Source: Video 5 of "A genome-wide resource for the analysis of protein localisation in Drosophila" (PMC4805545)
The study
The authors build a library of Drosophila genes tagged with GFP in large genomic clones, make fly lines carrying a tagged extra gene copy, and examine where the tagged proteins are found in several tissues and stages, in fixed and living animals.

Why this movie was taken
It is part of testing whether the tagged lines can be used for live imaging at higher time and spatial resolution in the developing indirect flight muscles of an intact pupa, about 14 h after puparium formation. Green is Act88F-GFP, a tagged flight muscle actin, in the flight muscle myotubes. Red is palm-Cherry (a membrane-targeted red protein) driven by him-GAL4 in the myoblasts. One panel shows both colours merged. It is a single plane from spinning disc confocal stacks taken every 2 min, with a printed clock in minutes running from 0 to 40. Pupae were imaged at 27 °C. No scale bar is visible in the frames supplied. Green arrows on some frames are author annotations.

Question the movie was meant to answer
Can individual myoblasts be followed next to the myotubes in a living pupa, and what happens to their position and their green and red signals over time?

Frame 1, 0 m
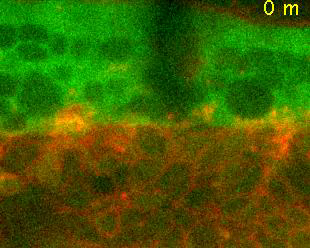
The flight muscle myotubes are growing by taking in myoblasts, and here the two cell types lie against each other in a living pupa. At this stage, as known from other work, myoblasts that came from the wing disc swarm over the myotubes, stick through adhesion and recognition proteins, and fuse after actin remodelling at the contact, adding cytoplasm and nuclei. The movie tests whether single myoblasts can be followed through this. Palm-Cherry marks myoblast membranes and Act88F-GFP marks the flight muscle actin of the myotube, so a fusing myoblast should lose its separate outline and gain GFP as the cytoplasms mix.

At 0 min, Act88F-GFP fills the myotube cytoplasm diffusely, with no striations, as expected before myofibrils form. It is reduced in rounded areas, probably nuclei or vacuoles, and in a broad gap that may separate two myotubes or reflect tissue leaving the plane. Palm-Cherry outlines densely packed myoblasts beneath, whose interiors hold little GFP. The border is mostly sharp, so most myoblasts here are still separate cells. At a few sites palm-Cherry membrane bulges into the myotube edge and overlaps GFP, most strongly in the close-up. These may be myoblasts attached or starting to fuse, but overlap in one frame cannot distinguish fusion from cells lying over one another.

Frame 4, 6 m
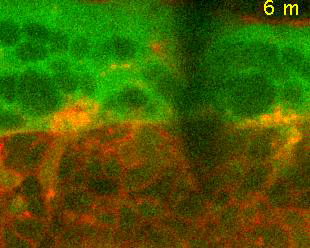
Myoblasts are rearranging against the myotube, and at one contact a myoblast is already filling with Act88F-GFP, the first hint of cytoplasmic mixing. At this second strong contact the signal shifts from an upright column to a band along the border with a trailing tail. The tail carries GFP by 2 to 4 min, and by 6 min a bright patch lies just under the border, with about three times the excess over the layer seen in the column at 0 min. This cell is probably starting to fuse, though overlap with myotube edge lying above or below it cannot yet be excluded.

The palm-Cherry-rich cluster embedded in the myotube edge stays in place for all 6 min and spreads slightly along it, as expected of adherent myoblasts. Below it, a slender palm-Cherry-outlined process sharpens from 2 min and reaches toward the cluster, perhaps a myoblast elongating to the contact. It holds slightly more GFP than its neighbours. Small palm-Cherry spots within the myotube area could be membrane left from earlier fusions or myoblasts lying in or over it.

The contact beside the gap fades as the dark zone moves over it and into the myoblast layer, dimming both markers. This makes a simple gap between myotubes less likely; overlying tissue or focus loss is more plausible, so the fading is not evidence of fusion.

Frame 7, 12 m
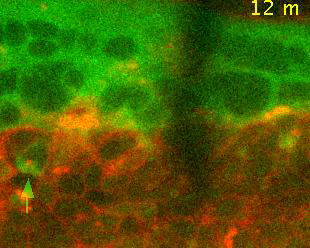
Individual myoblasts now fuse with the myotube, and cytoplasmic mixing is fast. By 8 min, within one 2 min step, a myoblast beside the dark zone gains a cup of Act88F-GFP around a darker centre, probably its nucleus, while palm-Cherry at the same place falls. New Act88F expression could hardly appear so quickly, so the GFP most likely flows in from the myotube through a fusion pore. By 10 min the cell has shrunk to a GFP-filled wedge, and by 12 min most of it has been absorbed into the myotube edge, leaving a small GFP-rich tip. A focus shift alone would not readily explain this sequence, while the neighbouring oval myoblast stays outlined and GFP-poor.

The cell at the other strong contact, already GFP-rich at 6 min, gathers its GFP into a round patch that is brightest at 12 min. A GFP-poor oval, probably its nucleus, lies between the patch and the myotube. At 12 min a third myoblast, GFP-poor 2 min earlier, gains a crescent of GFP at its far end from the myotube. The three cells share one pattern, with GFP strongest in the rear cytoplasm. The large cluster persists while the slender cell below it shortens and broadens toward it, so strong marker overlap does not predict imminent fusion.

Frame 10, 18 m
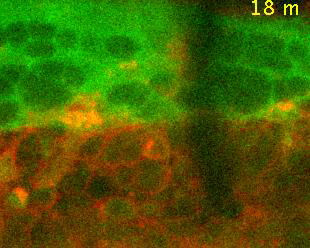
The third myoblast is now absorbed into the myotube, repeating the sequence of the first fusion. At 14 min Act88F-GFP has spread from its far end through a wedge that is weaker near the myotube. By 16 min the wedge is shorter and lies against the myotube edge. By 18 min only a faint trace remains below, while an oval pocket at the myotube edge is poor in palm-Cherry and already holds clearly more GFP than neighbouring myoblasts. The pocket is probably the cell's nucleus and leading cytoplasm being taken in, which fits GFP collecting first behind the nucleus. Exit from the focal plane could add to the fading, but the directed shortening and the pocket favour fusion. The first myoblast leaves a thin GFP strand between its neighbours at 14 and 16 min that has faded by 18 min, probably the last of its rear cytoplasm draining inward.

The GFP-containing cell at the other strong contact stretches into a thin strand reaching the myotube edge at 16 min, then dims, so its absorption is slower. The oval myoblast beside the vacated space fills out from a flattened to a rounder profile under the border without clear GFP gain, and the large cluster persists. Contact alone therefore does not set the timing; formation of a fusion pore is probably the limiting step.

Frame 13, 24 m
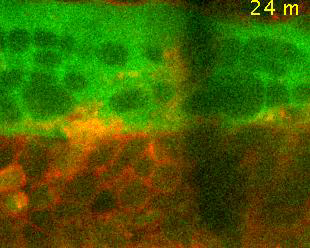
No new myoblast starts the full fusion sequence in this interval, but the third one seems to finish it and the long-lived contact changes shape. The palm-Cherry-poor pocket left where the third myoblast was absorbed fills with Act88F-GFP by 22 to 24 min and becomes part of the myotube edge, as expected when cytoplasms finish mixing.

At 20 min the slender cell below the cluster is a palm-Cherry-outlined pouch narrowing toward it. By 22 min its neck joins the cluster, and by 24 min the marker overlap reaches down as a broad wedge. This fits a myoblast pressing a wide face onto the myotube. Its GFP stays weak, at the level it has had since 2 min, and the cell does not shrink, so fusion is unproven.

At the other strong contact, the GFP strand is reduced to a small spot at 20 min and is gone by 22 min, while the palm-Cherry patch dims. This fits slow completion of a fusion, though loss from the plane could contribute.

Deeper in the layer, a small round body keeps both markers without touching the myotube here, and a palm-Cherry-outlined myoblast beside it also holds weak GFP. Some GFP in a cell is therefore not sufficient evidence of fusion; the body may be an out-of-plane link, or a phagocyte or dying cell.

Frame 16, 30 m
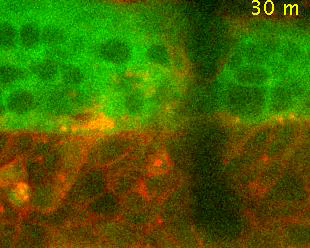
The long-lived contact resolves without a clear fusion: the myoblast below it stretches instead of being absorbed, although it looked well placed to fuse. Its broad wedge lengthens into a slender strand by 28 min, reaching deep into the myoblast layer with palm-Cherry along its sides. At 30 min a band of Act88F-GFP at the myotube edge still lies between it and the cluster, and its interior has gained no GFP. Tension on an adherent cell squeezed by moving neighbours could stretch it this way, although a second myoblast may contribute to the strand.

The cluster itself contracts inside the myotube edge to little more than half its area at 24 min, and leaves small palm-Cherry spots along the border. It is probably membrane from myoblasts that fused earlier, now being redistributed, though an overlying cell remains possible.

Within the myotube, the largest GFP-poor areas shrink or give way to smaller ovals. Most ovals are about as large as the GFP-poor centre of a fusing myoblast, so they are probably nuclei. The largest areas are about twice as wide, some with lobed outlines, so they could be clusters of nuclei spreading apart or leaving the plane, or vacuoles. The round double-marked body persists deep in the layer.

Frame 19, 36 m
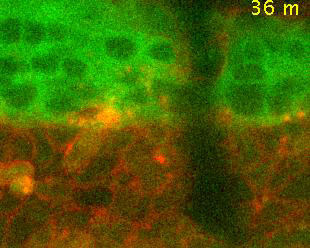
The stretched myoblast pulls in its trailing end while keeping its front at the myotube, so the elongation was reversible and not a stable tether. At 32 and 34 min it is an oblique spindle tapering into the layer. By 36 min it is a short, rounded cell beneath the cluster, and a palm-Cherry-rich spot on its flank has moved toward the myotube. Rear contraction by actomyosin, as in other migrating cells, probably drives this, although the change falls in one 2 min step and the thin tail could partly have left the plane. Its interior has weak GFP with no rise, so this may precede fusion but does not show it.

The cluster persists. The round body keeps its GFP-rich core and lies at the corner of the weakly GFP-positive myoblast that has stayed beside it. The palm-Cherry arch over both is that neighbour's outline, so it does not show that the body is engulfed.

The myotube beyond the dark zone now shows a smooth edge lined by palm-Cherry, with GFP dropping sharply across it. Part of the dark zone is therefore probably a real cleft between myotubes or splitting lobes, with shading of the myoblast layer on top. In flight muscle templates, myoblast fusion is known to drive splitting (PMC8834112), but no split is seen to advance here.

Most GFP-poor ovals keep their arrangement in rows, with only modest shifts, as expected of nuclei excluding Act88F-GFP.

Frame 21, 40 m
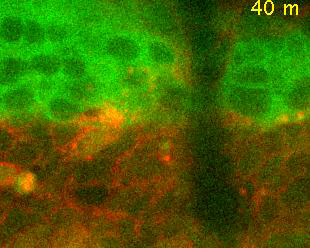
The myoblast beneath the cluster keeps compacting against the myotube, but has not fused by the end of the movie. It narrows at 38 min, then by 40 min is shorter and broader, pressed on the cluster with palm-Cherry still along its flank. Its interior is slightly richer in both markers at 40 min. A little Act88F-GFP may be entering, but a fusion pore should raise GFP without palm-Cherry, as in the cells absorbed earlier, so compaction or overlap with neighbouring membrane explains this as well.

The round double-marked body stays beside its palm-Cherry-outlined neighbour as a separate object; a dying cell or fragment remains possible. Near the dark zone, a small GFP spot ringed by palm-Cherry brightens between 38 and 40 min, too late to interpret.

The GFP-poor ovals hold their rows, again favouring nuclei. Over 40 min, single myoblasts could be followed, and three gained GFP and merged with or vanished at the myotube. Two were largely absorbed within about 4 to 6 min of gaining GFP, the third took about 16 min and is less certain, and the cell under the cluster stayed attached and separate far longer. Pore formation rather than contact probably sets the pace.

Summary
Flight muscle myotubes grow by fusing with myoblasts, which add cytoplasm and nuclei. As known from other work, adhesion and actin remodelling at the contact precede fusion pores (PMC8834112). Throughout this movie, Act88F-GFP fills the myotubes without striations, and palm-Cherry outlines a crowded, shifting myoblast layer against them. At 0-6 min the border stays mostly sharp, but a cell at one contact gains GFP from 2-4 min. It is brightest at 12 min, thins to a strand at 16 min and disappears by 22 min, a slow and less certain fusion. By 8 min a myoblast near the dark zone gains GFP; it is largely absorbed by 12 min, with a thin strand lasting to 16 min. Another gains GFP at 12 min, shortens toward the myotube at 14-16 min and leaves a pocket that fills with GFP by 22-24 min. GFP this fast most likely enters from the myotube through a pore. A palm-Cherry-rich cluster persists at the myotube edge to 40 min. A myoblast below it stretches by 28-30 min, retracts its rear by 36 min and remains separate at 40 min.

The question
The movie answers it largely. Single myoblasts can be followed for several minutes in the living pupa. The best evidence is at 8-12 min and 12-18 min, when two myoblasts gain Act88F-GFP, lose their separate palm-Cherry outlines and shrink into the myotube, as expected for fusion. A third does so more slowly from 2-4 to 20 min. The authors' arrows mark the same three cells. The frames from 24 to 40 min show the contrast: a myoblast changes shape at the myotube with only weak GFP, present since 2 min, and stays separate. Limits remain. One plane cannot exclude cells leaving focus or lying over one another, 2 min steps miss pore opening, and drift loses some cells. Three cells cannot give a fusion rate.

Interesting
1. In all three GFP-gaining myoblasts, GFP is strongest in the part farthest from the myotube, around or behind a GFP-poor centre, clearest at 8-12 min. The nucleus probably sits near the contact and excludes the actin, so the rear cytoplasm shows it best; the connection itself may lie outside this plane. The pattern is clear but the cause uncertain. Fast 3D imaging with a nuclear marker would test it.

2. The palm-Cherry-rich cluster lasts 40 min while neighbours fuse within minutes. It may be membrane left by earlier fusions, or a myoblast stalled before pore formation. Its persistence is clear, its identity is not. Photoconverting labelled membrane in single myoblasts, with an actin-focus marker, would separate these.

3. A round body deep in the layer carries both markers from about 10 min, and faintly from 6 min, to 40 min without visible myotube contact. It could be a dying cell, a phagocyte holding muscle debris, or a process from outside the plane. I have low confidence in any of these. Caspase and phagocyte reporters with full z-stacks would distinguish them.

